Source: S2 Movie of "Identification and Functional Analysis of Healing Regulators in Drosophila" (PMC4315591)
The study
The authors cut wing imaginal discs from third-instar Drosophila larvae with tungsten needles, culture them in modified MM3 medium, and test candidate genes by RNAi or overexpression. A disc has two epithelial layers, columnar and peripodial.

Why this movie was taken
It tests TCP1ζ (CG8231), a subunit of a chaperonin known to help fold actin and tubulin. The caption gives RNAi driven by En-Gal4 in the posterior compartment, with UAS-GFP (green) marking the cells of that compartment; the anterior compartment can serve as internal control. Red is not defined in the caption; the live-imaging methods use FM4-64, a membrane dye. Single panel, scale bar 50 µm. The general methods give confocal stacks (1 µm steps) every 10 min, started after 5 h of culture; no clock is printed. File order and caption indicate this movie, but the frames do not clearly show one GFP-filled compartment, so a mix-up with S1 Movie (no knockdown stated; FM4-64 red, green puc-Gal4 reporter of JNK activity) cannot be excluded.

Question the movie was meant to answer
How do the wound edges and the cells around them behave over time when TCP1ζ is knocked down?

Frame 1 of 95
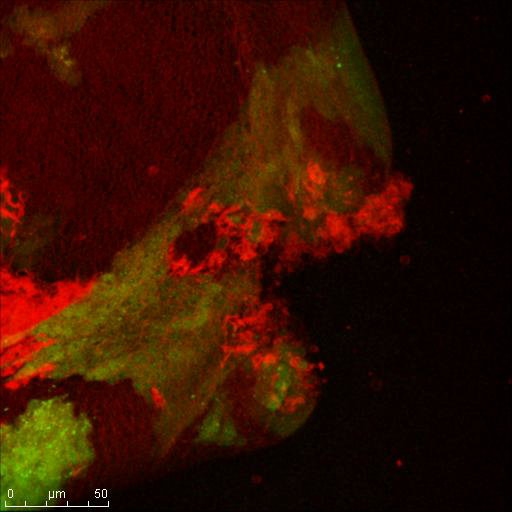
The cut wing disc is a wound in a folded two-layered sac, with tall, tightly packed columnar cells on one side and a thin, flat peripodial layer on the other. In discs studied elsewhere, the cut edges of the two layers first contact each other. JNK signalling then switches on in edge cells, and actin cables and protrusions pull and zip the like epithelia back together. TCP1ζ helps the chaperonin fold actin and tubulin, so losing it should weaken this machinery; the movie asks whether the edges can still advance and hold.

Here the wound is still open: a notch some 30–50 µm wide separates two rounded lobes of the disc margin. Ragged, intensely labelled material lines both lips, probably damaged cells and debris whose exposed membranes take up FM4-64, if that is the dye. At the base of the notch, a GFP-positive sheet already joins the lobes. Its streaked, fanned texture suggests cells stretched under tension, perhaps peripodial, though one frame cannot show pulling. A rimmed gap about 20 µm across pierces the sheet nearby; its floor is labelled about as faintly as the columnar epithelium elsewhere, so it is probably a hole in the overlying layer, not through the disc.

GFP lies in separate patches with weakly labelled epithelium between them, rather than filling one compartment. In the authors' puc-GFP recording of a healing disc, GFP is almost absent at first and later confined to the wound edge, so broad GFP at the outset fits En-Gal4 somewhat better. Still, I cannot yet separate knockdown from control cells.

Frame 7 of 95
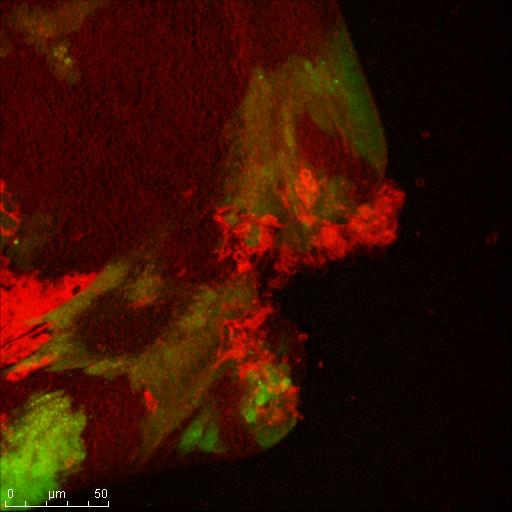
Over roughly an hour (if frames are 10 min apart), the wound edges approach without sealing: the upper lip advances several micrometres and the inner part of the notch narrows by about 8 µm, from some 44 to 36 µm. The outer mouth stays wide and both edges remain ragged, so some closing movement is available at this stage, whether from the edges themselves or from bending of the lobes.

The GFP-positive sheet dims at one spot, then loses signal over a widening oval, while its connection to the upper lobe fades and the rim of the small gap breaks up. The faint, fine-grained epithelium appearing in both places suggests columnar cells beneath. The sheet may be thinning and retracting, but a bulging disc crossing a fixed optical plane would look similar.

Cells in the lower lobe become brighter for GFP, some as distinct rounded bodies. Brightening beside the wound would fit a rising puc reporter, though focus or continuing En-Gal4-driven GFP could explain it; I see no TCP1ζ-specific defect yet.

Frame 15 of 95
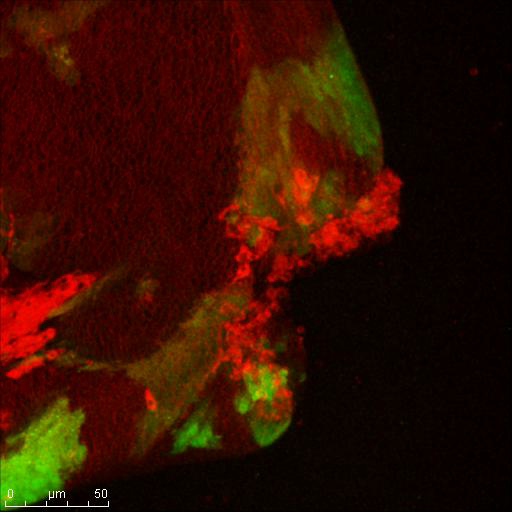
The two cut edges begin to link at the base of the notch, but the lips stop converging. Membrane-rich, rounded material from both lips gathers into a thin, irregular chain that almost spans the gap, leaving a dark slit behind it. This is probably damaged cells and debris being drawn together; no continuous epithelium has formed. Farther out, the upper lip gains another micrometre or two until about frame 10, then slips back about 4–5 µm, so the opening ends near 36 µm, as it began. The early approach is therefore not held.

The GFP-positive sheet keeps fading: the rim over the oval window shrinks to thin strands and a small island, leaving a compact band leading to the wound base. A strongly labelled cell at the sheet's border moves only about a micrometre, however, and fine-grained columnar cells come into view without any bunching of the sheet around them. The columnar layer bulging through the optical plane is therefore likelier than retraction, though some contraction is not excluded.

Lower-lobe cells brighten further and cluster, which fits reporter build-up or crowding. Some edge movement clearly persists, but without an identifiable knockdown compartment I cannot say whether TCP1ζ loss slows it.

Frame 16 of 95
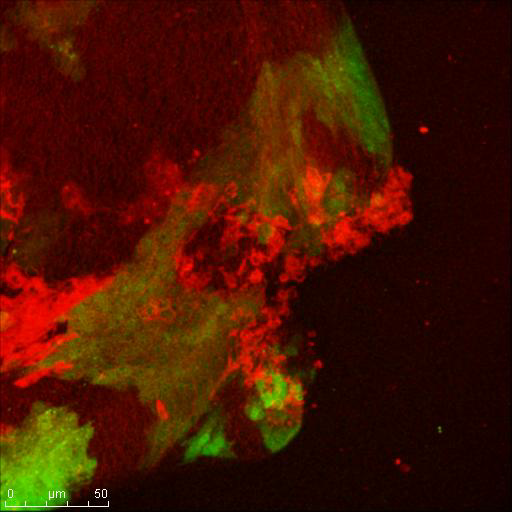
The GFP-positive sheet is still intact over the columnar epithelium: in one interval it reappears across the whole oval window, some 50 µm wide, and again reaches toward the upper lobe. Cells could hardly spread that far in about 10 minutes. The disc also shifts sideways by 4–5 µm, GFP steps up by roughly 10–20% in several separate regions, and membrane-dye signal in the medium about triples. Recording was probably interrupted here for refocusing and perhaps fresh dye, so this step is not one continuous biological change.

The small island now appears as a few cells with strongly labelled outlines within the continuous sheet, and membrane-rich clumps appear along the sheet's inner border that were not visible before. Both may be damaged cells newly reached by dye. The sheet's broad, flat form over fine-grained columnar cells supports a peripodial identity. Beside the notch base, ragged, membrane-rich cells line a gap in this layer, now some 35 by 30 µm and clearly larger than the 20 µm hole first seen, so the peripodial layer is opening rather than closing.

Relative to the disc, the outer lips, thin bridging chain and GFP-bright lower-lobe cells barely change. This interval shows no healing step and no measurable effect of TCP1ζ loss.

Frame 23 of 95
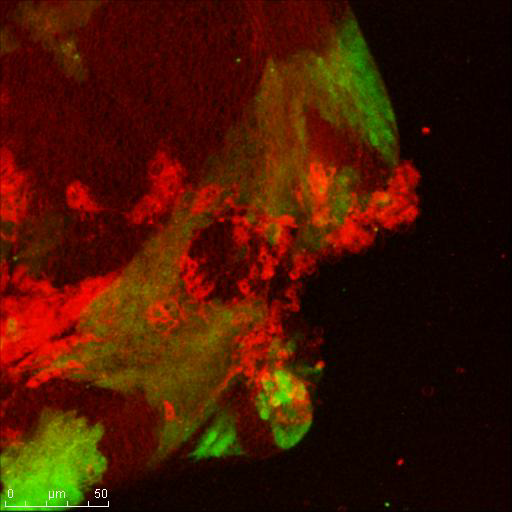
The wound lips mostly hold in place: over about an hour (if frames are 10 min apart), the disc drifts a few micrometres as a unit, and the lips stay about as far apart. The thin chain of membrane-rich cells between them persists without thickening into an epithelium.

The gap in the GFP-positive layer beside the notch base not only stays open but grows modestly, by some 15–30% in area from frame 17, to about 40 by 30 µm. Much of the ragged material across its middle is lost early, and the opening looks darker and rounder, with rounded cells beaded along its rim. Damaged cells may be detaching or gathering at the edge. A contracting actin ring would round a hole while shrinking it, so the growth argues against an effective purse string; no actin is labelled.

Elsewhere the GFP-positive sheet keeps its extent, and GFP continues to rise in the margin of the upper lobe. The stalled closure would fit weakened cytoskeletal function after TCP1ζ loss, but a slow phase of normal healing remains equally possible.

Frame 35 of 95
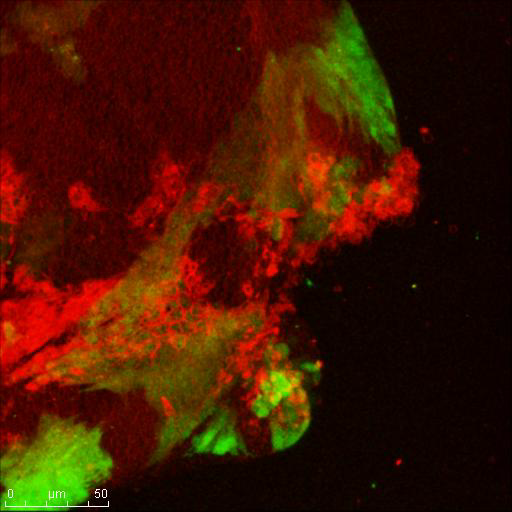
The wound begins to reopen over about two hours (if frames are 10 min apart): the debris-lined upper lip draws back roughly 5 µm while the lower lobe stays put, and the chain of membrane-rich cells stays thin and discontinuous. The gap in the GFP-positive layer beside the notch base widens to about 50 by 35 µm, and the strap of GFP-positive cells linking the sheet to the upper lobe narrows by several micrometres. The peripodial connection is therefore thinning, not closing.

Within the sheet, a network of labelled outlines spreads progressively from the few strongly outlined cells near its middle across some 60 µm. Its steady growth, while the surrounding sheet stays in view, argues against another sudden focal reset. Many outlines are only about 5 µm across, small for flat peripodial cells, so my earlier assignment to the sheet itself is uncertain. They may be columnar cells coming up against it as the tissue bends, or cells contracting, becoming permeable or dying. Dye in the medium is also still higher than at the start, so slow dye entry could reveal cells already there.

At both lips, some GFP-positive cells look rounder and more distinct, consistent with loosening or damage. Persistent failure to zip fits impaired actin or tubulin folding, but without an identified control compartment it cannot be assigned to TCP1ζ.

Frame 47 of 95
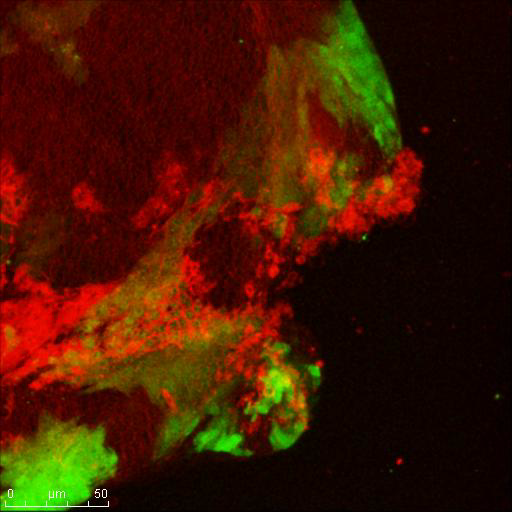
The wound fails to advance for another two hours or so (if frames are 10 min apart): the upper lip draws back a further 2–4 µm with its lobe, the gap beside the notch base stays open at about 50 by 35 µm, and the loose chain of membrane-rich cells forms no epithelium. The GFP-positive strap running past the gap to the upper lobe thins from about 23 to 17 µm, as if its cells are contracting lengthwise or being lost from the rim.

Cells around the wound are still remodelling. In the lower lobe, rounded GFP-positive cells gradually become angular and ragged, GFP breaks up within the once-smooth tip, and the nearby fan of elongated cells shortens into compact clumps, while overall GFP there levels off. Weakened actin or microtubules could cause such a loss of shape, but so could damage, local contraction or slow tilting.

The network of small outlined cells has nearly stopped spreading; it becomes denser, with a sharper border against the smooth GFP-positive sheet. Many outlines enclose GFP, making widespread membrane rupture less likely, since soluble GFP should leak out, although overlying sheet could add signal. Intact, crowded cells pressed against the sheet, or sheet cells themselves packing together, now seem likelier than dying ones. None of this isolates a TCP1ζ effect.

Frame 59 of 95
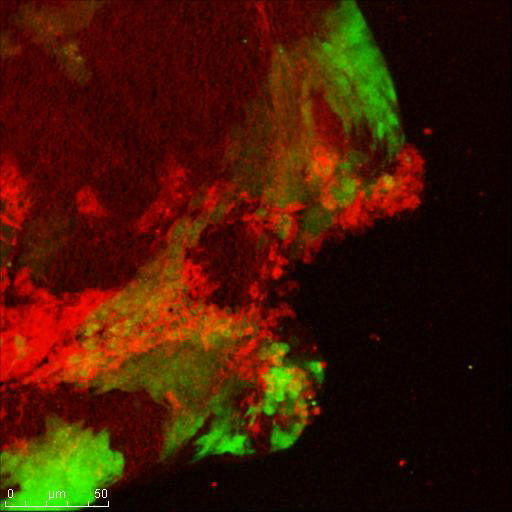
The wound stays stalled for roughly two more hours (if frames are 10 min apart): the lips do not approach, the chain of membrane-rich cells remains broken, and the gap at the notch base keeps its size.

The activity is local. The dark cleft between the strongly labelled tissue and the network of small outlined cells narrows until only small pits remain, and the nearby finger-like border blunts. These cells are probably packing together, though slight tilting could also close a cleft. Many outlines still enclose GFP, supporting the view that they are intact.

At the upper lip, GFP-positive cells become distinct spheres ringed by membrane label, while the GFP band above frays into streaks. In the lower lobe, the cells that were angular now look rounder, and small bodies bead along its rim, suggesting loosening or shedding of damaged cells. This reversal makes steady cytoskeletal collapse less convincing. Poor adhesion or tension after TCP1ζ loss remains possible, but culture damage would look similar.

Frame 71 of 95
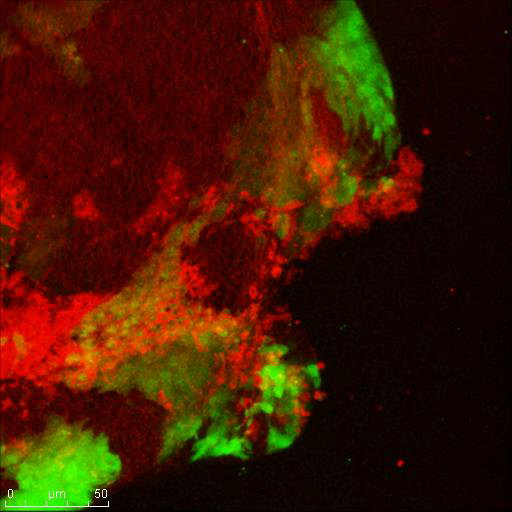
The wound is still stalled after roughly two more hours (if frames are 10 min apart). The lips do not converge, the gap at the notch base keeps its size, and the bridging chain remains a string of separate membrane-rich cells. The whole disc drifts only a few micrometres, so the tissue is holding its shape rather than reopening.

Change is confined to the edges. Between the lower lobe's GFP-bright cells and the GFP-positive sheet, membrane-labelled material gradually resolves into rounded and streaked bodies, while small bodies persist along the lobe's rim. Cells there are probably loosening or being sorted out of the epithelium. At the upper lip, the GFP band's ragged end draws in a few micrometres while the debris beside it hardly moves, perhaps through local contraction or cell loss.

The small outlined cells still enclose GFP, and their mosaic becomes slightly clearer along the band toward the notch, supporting intact, packed cells. Such limited, uncoordinated edge movement would fit impaired actin or tubulin folding, but the movie still offers no identifiable control compartment.

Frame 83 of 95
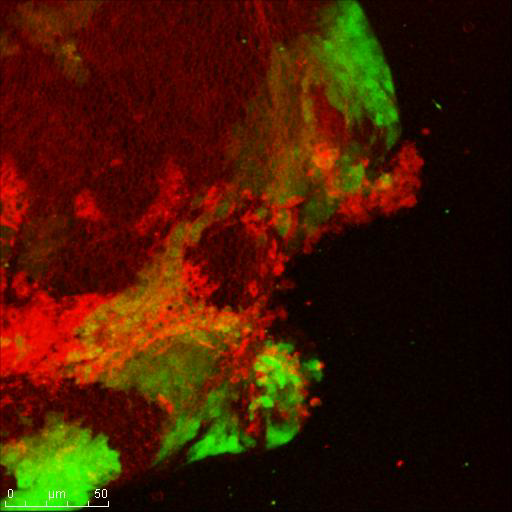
The wound edge gives way again over about two more hours (if frames are 10 min apart): the upper lip draws back about 3 µm, the gap at the notch base stays open, and the bridging cells remain separate. The tissue around it is nevertheless reorganising.

The lower edge of the small-cell network gradually changes from a beaded border into a smoother arc against the GFP-positive sheet, with membrane label lining up along it. The cells are probably aligning along a deepening fold or under tension. Actin is unlabelled, so this is not evidence of a cable, and the blurring mosaic could partly reflect tilt.

In the lower lobe, the bright GFP-positive clump resolves into elongated cells packed side by side without becoming more compact overall. A GFP-positive cell protruding from the rim has been there for hours and stays attached. Beside it, a membrane-labelled body repeatedly moves off the rim and back, so it is loosely held rather than clearly shed. Cells here evidently retain some ability to change shape, which weakens the idea of progressive cytoskeletal collapse. If they are knockdown cells, TCP1ζ loss may impair coordinated closure more than local movement, but their genotype remains uncertain.

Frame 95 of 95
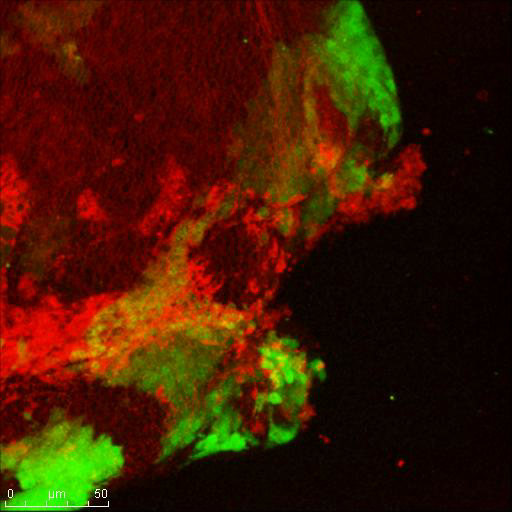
The wound ends the movie unhealed: over the last two hours or so (if frames are 10 min apart), the lips hold still, the gap at the notch base stays open, and the bridging cells form no continuous epithelium. The whole record is nevertheless one of reopening: since the closest approach near frame 10, the upper lip has drawn back some 15–18 µm with its lobe, and the notch opening has grown from roughly 33 to 56 µm.

The membrane-labelled arc bordering the small-cell network fades and blurs; a shifting fold or tilt explains this at least as well as lost tension. In the lower lobe, the GFP-bright cells become more distinct as rounded and elongated cells, as do GFP-positive cells beside the sheet. The membrane-labelled body that stood off the rim is gone by frame 87 and probably detached, while the GFP-positive cell protruding there remains. Another free body just off the rim appears only in the last frame, so its origin is unknown.

Across roughly 16 hours, cells kept changing shape locally without joining the edges. That would fit impaired actin or tubulin folding, but culture damage or slow healing could look similar. Without an identifiable control compartment, the movie alone cannot assign the failure to TCP1ζ loss.

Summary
A cut wing disc normally heals when its columnar and peripodial edges meet, JNK signalling switches on, and actin cables and protrusions zip the epithelia together. TCP1ζ should support this because its chaperonin is needed to fold new actin and tubulin [PMC6363620]. Here, over about 16 hours (if frames are 10 min apart, after 5 h of culture), the wound approached, then reopened. The notch narrowed from about 44 to 33 µm by frame 10; the upper lip then drew back, mostly at frames 23–59 and 71–83, leaving about 56 µm. By frame 15, membrane-rich cells and debris formed a loose chain across the notch base, never a continuous epithelium. Behind it, a hole in the GFP-positive, probably peripodial layer grew from about 20 µm to 50 by 35 µm by frame 35 and persisted, with columnar epithelium as its floor, while the GFP-positive strap past it narrowed from about 28 to 11 µm. The sheet's loss and return at frames 7–16 was mostly focal; at frame 16 the disc shifted and dye in the medium tripled. From frames 16 to 41, a network of small outlined cells spread within the sheet and stayed.

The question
The movie answers this partly. The edges approach briefly, link through scattered cells, then slip back, while nearby cells keep changing shape (frames 1, 10, 15, 35, 59, 95). The authors' other recording, with puc-driven GFP and no knockdown stated, gives a contrast: on its own 10-minute clock, the notch closes within roughly 4–6 h of imaging, and GFP appears only along the wound edge. This movie looks unlike it, so a mix-up is unlikely. One disc of another genotype and cut is a weak control, however. Here no GFP-filled compartment separates knockdown from control cells, and actin and tubulin are unlabelled. Failed zipping fits impaired folding, but culture damage or a severe cut would look similar, and depleting one chaperonin subunit also frees other subunits to act alone [PMC6363620]. Matched control movies and a clear compartment boundary are needed.

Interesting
1. GFP rises unevenly: more than threefold in the upper margin and more than twofold in the lower lobe, both levelling off, but about 1.9-fold in the central sheet, 1.5-fold in a bright patch away from the notch (partly near saturation), and not at all in a faint distant patch (frames 1, 35, 59, 95). A step at frame 16 contributes. The strongest rise near the cut could reflect JNK-dependent expression, since puc is reported to start near disc wounds by 5 h and peak at 12 h [PMC2939566], or driver output and cell crowding. The rise is fairly certain, its cause is not. Test with En antibody, a separate JNK reporter and JNK inhibition.

2. The outlined-cell network spreads after the dye step and stays (frames 16, 35, 71). It may be columnar cells pressing against peripodial tissue, peripodial cells contracting and packing as the strap thins, or slow dye access. Gradual spread makes a single focal jump unlikely. Test with full z-stacks, layer-specific markers and a genetically encoded membrane label.

3. GFP-positive cells round up, and one protrudes from the lower lobe's rim from about frame 21 without leaving; a membrane-labelled body beside it is lost around frames 85–87 (frames 35, 83, 87). Weak adhesion, mitotic arrest from tubulin failure or cell death could explain this. Shedding is only probable. Test with cleaved caspase, phospho-histone H3 and E-cadherin staining, comparing knockdown with control and rescue.

